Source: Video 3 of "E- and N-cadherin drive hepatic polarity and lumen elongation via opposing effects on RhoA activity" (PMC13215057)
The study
The authors use Can 10 cells, a rat hepatocyte line that forms bile canaliculi (BCs, narrow apical lumens between neighbouring cells), and knock down proteins with siRNA to test what the two cadherins and Rho signalling do in cell polarity, cell division and BC formation.

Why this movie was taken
ARHGEF17 is a guanine nucleotide exchange factor, a candidate activator of RhoA. Cells that already had a BC were filmed around cell division. Left panel: control siRNA; right panel: ARHGEF17 siRNA; imaging began 48 h after transfection. Red is dTomato-2xrGBD, a biosensor that binds active (GTP-bound) RhoA; there is no separate membrane, DNA or BC marker. The paper describes the BC as a dark space between adjacent cells. Spinning disk confocal; whether these are single slices or projections is not stated. 13 frames, one every 10 min; the printed clock (hh:mm) runs from -01:00 to 01:00, with 00:00 set around cleavage furrow ingression. Scale bar 10 µm.

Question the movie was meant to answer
Does losing ARHGEF17 change where, when or how strongly the active-RhoA signal appears as these cells divide?

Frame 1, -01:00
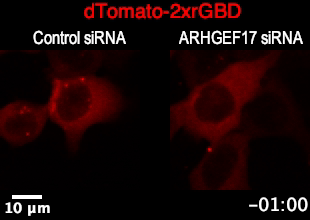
Hepatocytes keep a narrow apical lumen, the bile canaliculus, between neighbours, and a dividing cell has to round up and split without losing it. Active RhoA at the membrane drives formins and, through ROCK, myosin II, so it powers both the contractile ring and cortical tension around the lumen. In cytokinesis generally, the exchange factor Ect2 switches on RhoA at the cell equator; the knockdown asks whether ARHGEF17 supplies some of the RhoA activity here, at the furrow or elsewhere on the cortex. The rGBD sensor floats in the cytosol and gathers where GTP-bound Rho sits, so its local enrichment over a cell's own cytosol matters more than overall brightness, which varies with expression.

An hour before furrowing, the central cell in each panel is still spread, and its nucleus excludes the sensor with a sharp border, so the nuclear envelope is intact and mitosis has not visibly begun. The control cell already concentrates sensor along one side, about 1.5 times its own cytosol, suggesting active RhoA at that cortex. Only the lower end of this band lies near the labelled left neighbour; the rest borders a dark area that could be a canaliculus or an unlabelled cell. Scattered puncta may be vesicles or sensor aggregates. The ARHGEF17-depleted cell holds its sensor almost evenly in the cytosol, with at most a rim about a tenth brighter on its left side. The bright spot beneath it lies on the edge of the lower cell.

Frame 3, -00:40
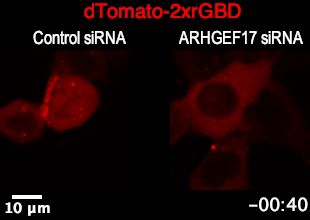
The control cell has entered mitosis. Its nucleus still excluded the sensor at -00:50, but by -00:40 the sensor fills the cell centre, so the nuclear envelope has broken down within those ten minutes. The cell was already withdrawing its lower process, and now it has pulled in its right side too and rounded up. Rounding in other cells relies on RhoA and myosin II across the cortex, yet here the free cortex shows no clear sensor enrichment. Active Rho instead persists as a sharper band along the left side, which stays fairly straight, probably because it is still anchored there. The band is now visibly in two parts: a narrow dip in sensor separates a long upper stretch from a small bulge at its lower end, where it meets the labelled neighbour.

The ARHGEF17-depleted cell remains spread with an intact nucleus and no comparable band. Since it is still in interphase, the cells are not stage-matched here, although the control had its band before mitosis.

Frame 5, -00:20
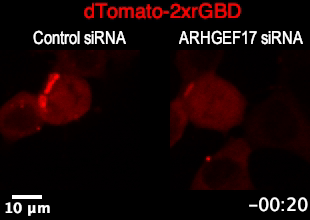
Both cells are now in mitosis, but the control is further on. Its chromosomes, which exclude the sensor, formed a single dark plate at -00:30, one end pointing at the gap in the Rho band. By -00:20 there are two dark masses about 9 µm apart, set on either side of the earlier plate's line, so the cell has probably entered anaphase. It has no furrow yet. Its band keeps the two segments and has risen to about 2.6 times its own cytosol. The cortex may be recruiting more active Rho, or rounding may be compacting the membrane there.

The ARHGEF17-depleted cell lost its nuclear barrier by -00:30, about ten minutes after the control, and by -00:20 it has withdrawn its upper process and largely rounded up. Rounding therefore goes ahead despite the siRNA; in other cells Ect2 drives it (PMC3763371). A short sensor band, faint at -00:30, has sharpened on its upper left side to about 1.6 times cytosol over 4 to 5 µm. Cortical Rho activation there is not abolished, but it is shorter and weaker than in the control. This cell too has no furrow.

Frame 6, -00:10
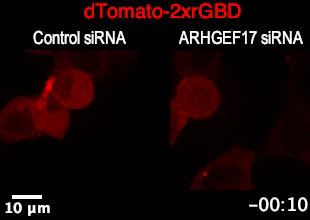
The control cell has split within these ten minutes, completing the division that its separating chromosomes announced; furrow ingression itself fell between frames. Two daughters are now separated by a deep cleft on the free side and a thin line of sensor, probably Rho still active along the new division plane. That line meets the junction of the two band segments, so each daughter seems to inherit part of the Rho-rich side, though the lower part has dimmed. The furrow may have closed mainly from the free side. Each daughter has a dark region near the new interface, probably segregated chromosomes or a re-forming nucleus, though a lumen is not excluded.

The ARHGEF17-depleted cell is still mitotic: it has let go on its right and become a compact sphere about 14 µm across. The dark ring inside it, about 7 µm wide, is probably chromosomes seen along the spindle axis, which would point the spindle out of the image plane. Its short band has weakened to a thin arc, about 1.3 times the adjacent cytosol, but is still present. That could mean poorly sustained Rho activity, or a shift in focus as the cell moved. It has no furrow yet, so furrow Rho cannot be compared.

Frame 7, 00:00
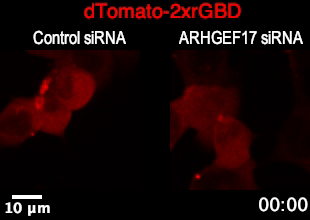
The ARHGEF17-depleted cell has now divided, so depletion has not blocked cytokinesis; ingression fell between frames. One daughter stays beside the left-hand neighbours, already broad and low. The other lies in previously empty space, reaching the lower cell. Both conditions took about 30 minutes from nuclear envelope loss to two daughters, within the 10-minute sampling.

At this matched stage, active Rho is arranged differently. The depleted daughters share one compact spot where they meet, perhaps the remnant ring or midbody region, plus a faint rim on the lower daughter. The upper daughter keeps a weak arc on its outer left edge, where the band was, about a quarter brighter than the cytosol behind it. Blurred edges suggest part of this daughter is out of focus, as a division tilted out of the image plane would produce. Furrow Rho during ingression was not captured.

The control daughters remain pressed together, and their division-plane line has faded, as expected once constriction ends. Both segments of the old Rho band stay bright, about twice the cytosol. The lower one, dimmed earlier, has brightened into a small loop, possibly membrane around a canaliculus. Which daughter owns the upper segment is unclear.

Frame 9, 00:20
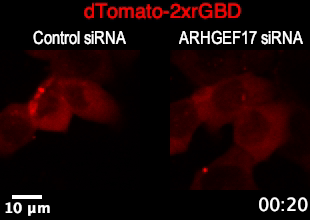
Both pairs are leaving mitosis, re-forming nuclei and spreading. The control daughters regain dark, sensor-excluding centres, and the one on the free side, still round at 00:10, then stretches away from its sister. The depleted daughters were separated by a cleft at 00:10. By 00:20 they have flattened together and closed it, and both have large round nuclei that exclude the sensor, so nuclear reassembly and respreading do not visibly fail after the siRNA.

Active Rho still differs. The control keeps a bright, beaded arc on its old band side, most of it bordering the left daughter. It has outlasted rounding, division and respreading, which suggests a lasting cortical domain, perhaps around a canaliculus, rather than a furrow remnant. In the depleted pair, the contact spot lengthened at 00:10. At 00:20 a short streak lies several micrometres away, at the rim of the upper daughter's nucleus rather than on the boundary between sisters. It could be a displaced midbody, but the cells moved too much between frames to be sure it is the same structure. The thin arc of 00:00 is gone. Sensor near the left neighbours is bright but spread over a broad wedge, more like thicker cytoplasm than a cortical band.

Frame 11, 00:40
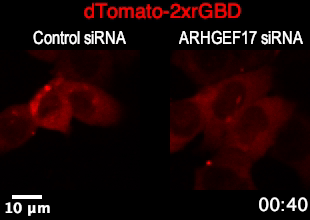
The depleted daughters keep respreading as interphase cells without rebuilding a sharp Rho-rich cortex. By 00:30 the upper daughter has spread into the gap beside its left neighbour and the lower cell, and thin cytoplasm still fills most of it. By 00:40 both nuclei exclude the sensor sharply. Adhesion and protrusion therefore seem to work after the siRNA. Sensor on the side facing the left neighbours is brighter than in the rest of the upper daughter, but it forms a wedge about 4 µm broad, without a membrane-like line. Thicker cytoplasm could account for it, though some active Rho there is not excluded.

The control pair barely moves, yet the left daughter keeps its active-Rho arc. The beads there have partly merged into a smoother band, still about twice its own cytosol. Persistence this long after division favours continuing Rho activation at a stable cortical domain, probably canalicular, though no lumen can be confirmed. Small puncta near the right daughter's nucleus may be vesicles.

The depleted pair's streak now overlaps the upper nucleus: it could be a midbody remnant above or below the nucleus, or a nuclear-envelope fold. A fainter spot between the daughters is new, and its identity is unclear.

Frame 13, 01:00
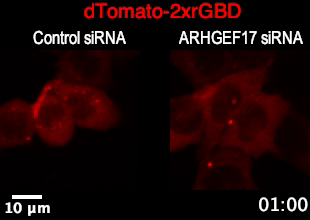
The control daughter holds its active-Rho domain to the end of the hour while the rest of the cell remodels. Its free lower edge advances as a rounded lobe, yet the opposite side stays put and its band narrows from nearly 3 µm to about 2 µm, a straight line at least twice as bright as its own cytosol. Thinning cytoplasm behind the band may contribute, but a fixed, membrane-hugging line favours local Rho activation, probably at a canalicular cortex. Puncta below its nucleus are probably vesicles.

The depleted daughters change shape little. Sensor near the left neighbours tightens somewhat into an oblique patch, still about 3.5 µm broad and without the control's sharp line, so a weak or late Rho domain there cannot be separated from thick cytoplasm. The spot between the daughters has become compact and much brighter, while the nuclear streak has become a small dot. The spot sits at the end of a narrow dark cleft between the daughters, which fits a midbody remnant. It appeared only late and cannot be traced to the division, so a vesicle, an aggregate or a new contact site remains possible. The cleft has no sensor-rich rim, so it gives no sign of a Rho-active lumen.

Together, this pair of divisions suggests that ARHGEF17 supports strong, sustained, one-sided cortical Rho more than division itself. With one cell per condition, ingression missed and no lumen marker, furrow Rho and canalicular identity remain unresolved.

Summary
Hepatocytes keep an apical lumen between neighbours while they round up and divide, and active RhoA can drive the actomyosin that shapes both the lumen cortex and the furrow. The control cell already concentrated active Rho along one side at -01:00, before visible mitosis. It lost its nuclear barrier by -00:40, when the band was already split by a narrow gap. It had a chromosome plate at -00:30 and two separated chromosome masses, probably anaphase, at -00:20, while the band rose from about 1.5 to 2.6 times its own cytosol. By -00:10 it had two daughters whose division plane met the band near the gap. The band outlasted division, remaining as a beaded arc at 00:20 and a line about 2 µm wide at 01:00, mostly along the left daughter.

The ARHGEF17-depleted cell lost its nuclear barrier by -00:30, rounded up, divided by 00:00 and had re-formed nuclei and respread by 00:20. Its only sharp one-sided band was short and weaker, about 1.6 times cytosol at -00:20 and 1.3 times at -00:10 and 00:00, and it was lost by 00:20. Afterwards the same side held a broad bright wedge, and compact spots appeared, but no sharp lasting line. The paper's companion movie of an unmanipulated division shows similar sensor-rich lines flanking the canaliculus between two labelled cells, persisting through division. The control band therefore probably marks canalicular cortex, although no lumen could be confirmed here.

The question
The movie answers partly. In this pair, ARHGEF17 depletion goes with less active Rho on one side of the cell: no clear band at -01:00, a short one with weaker contrast over cytosol at -00:20, and only a broad, blurred accumulation at 00:20 and 01:00, while the control keeps a sharp band. Cortical Rho activation is therefore reduced and brief rather than abolished, and division still completes in about 30 minutes from nuclear envelope loss in both cells. A role at the contact side is plausible: in the paper's other movie ARHGEF17-GFP concentrates at cell contacts, and elsewhere the protein is reported at cell junctions and the mitotic cortex (PMC9249204). Whether furrow Rho changes is unanswered, because ingression fell between frames in both cells. One cell per condition, possible focus differences, unknown knockdown efficiency and no lumen marker prevent a firm causal or canalicular conclusion.

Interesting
1. The control band's gap is present at -00:40, before the chromosome plate forms. The plate at -00:30 points at it, and the division plane meets it at -00:10. The Rho-rich domain might be parted before ingression, or help position the furrow. Low confidence; a lumen may simply bend there. Test with membrane, lumen and spindle markers, imaging every 30 seconds.

2. The depleted cell's band appears with mitosis and then weakens. A mitotic activator such as Ect2, which activates RhoA from prophase in other cells (PMC3763371), might briefly compensate, or knockdown may be incomplete. Low to moderate confidence, since focus could contribute. Test with z-stacks, knockdown measurement, siRNA-resistant rescue and Ect2 inhibition or double depletion.

3. The two divisions are oriented differently. The control spindle lies roughly 30° from the Rho band, and its division plane crosses the band. The depleted cell's chromosome ring at -00:10 suggests a spindle tilted out of the image plane, and one daughter ends up away from the left neighbours. Hepatocytes normally aim the spindle at the flank of the canaliculus, and HepG2 cells usually pass the lumen to one daughter (PMC3866089), so a weaker apical domain might misorient division. Low confidence, because neighbour geometry differs. Test by measuring spindle angle relative to a marked canaliculus in many cells, with rescue.

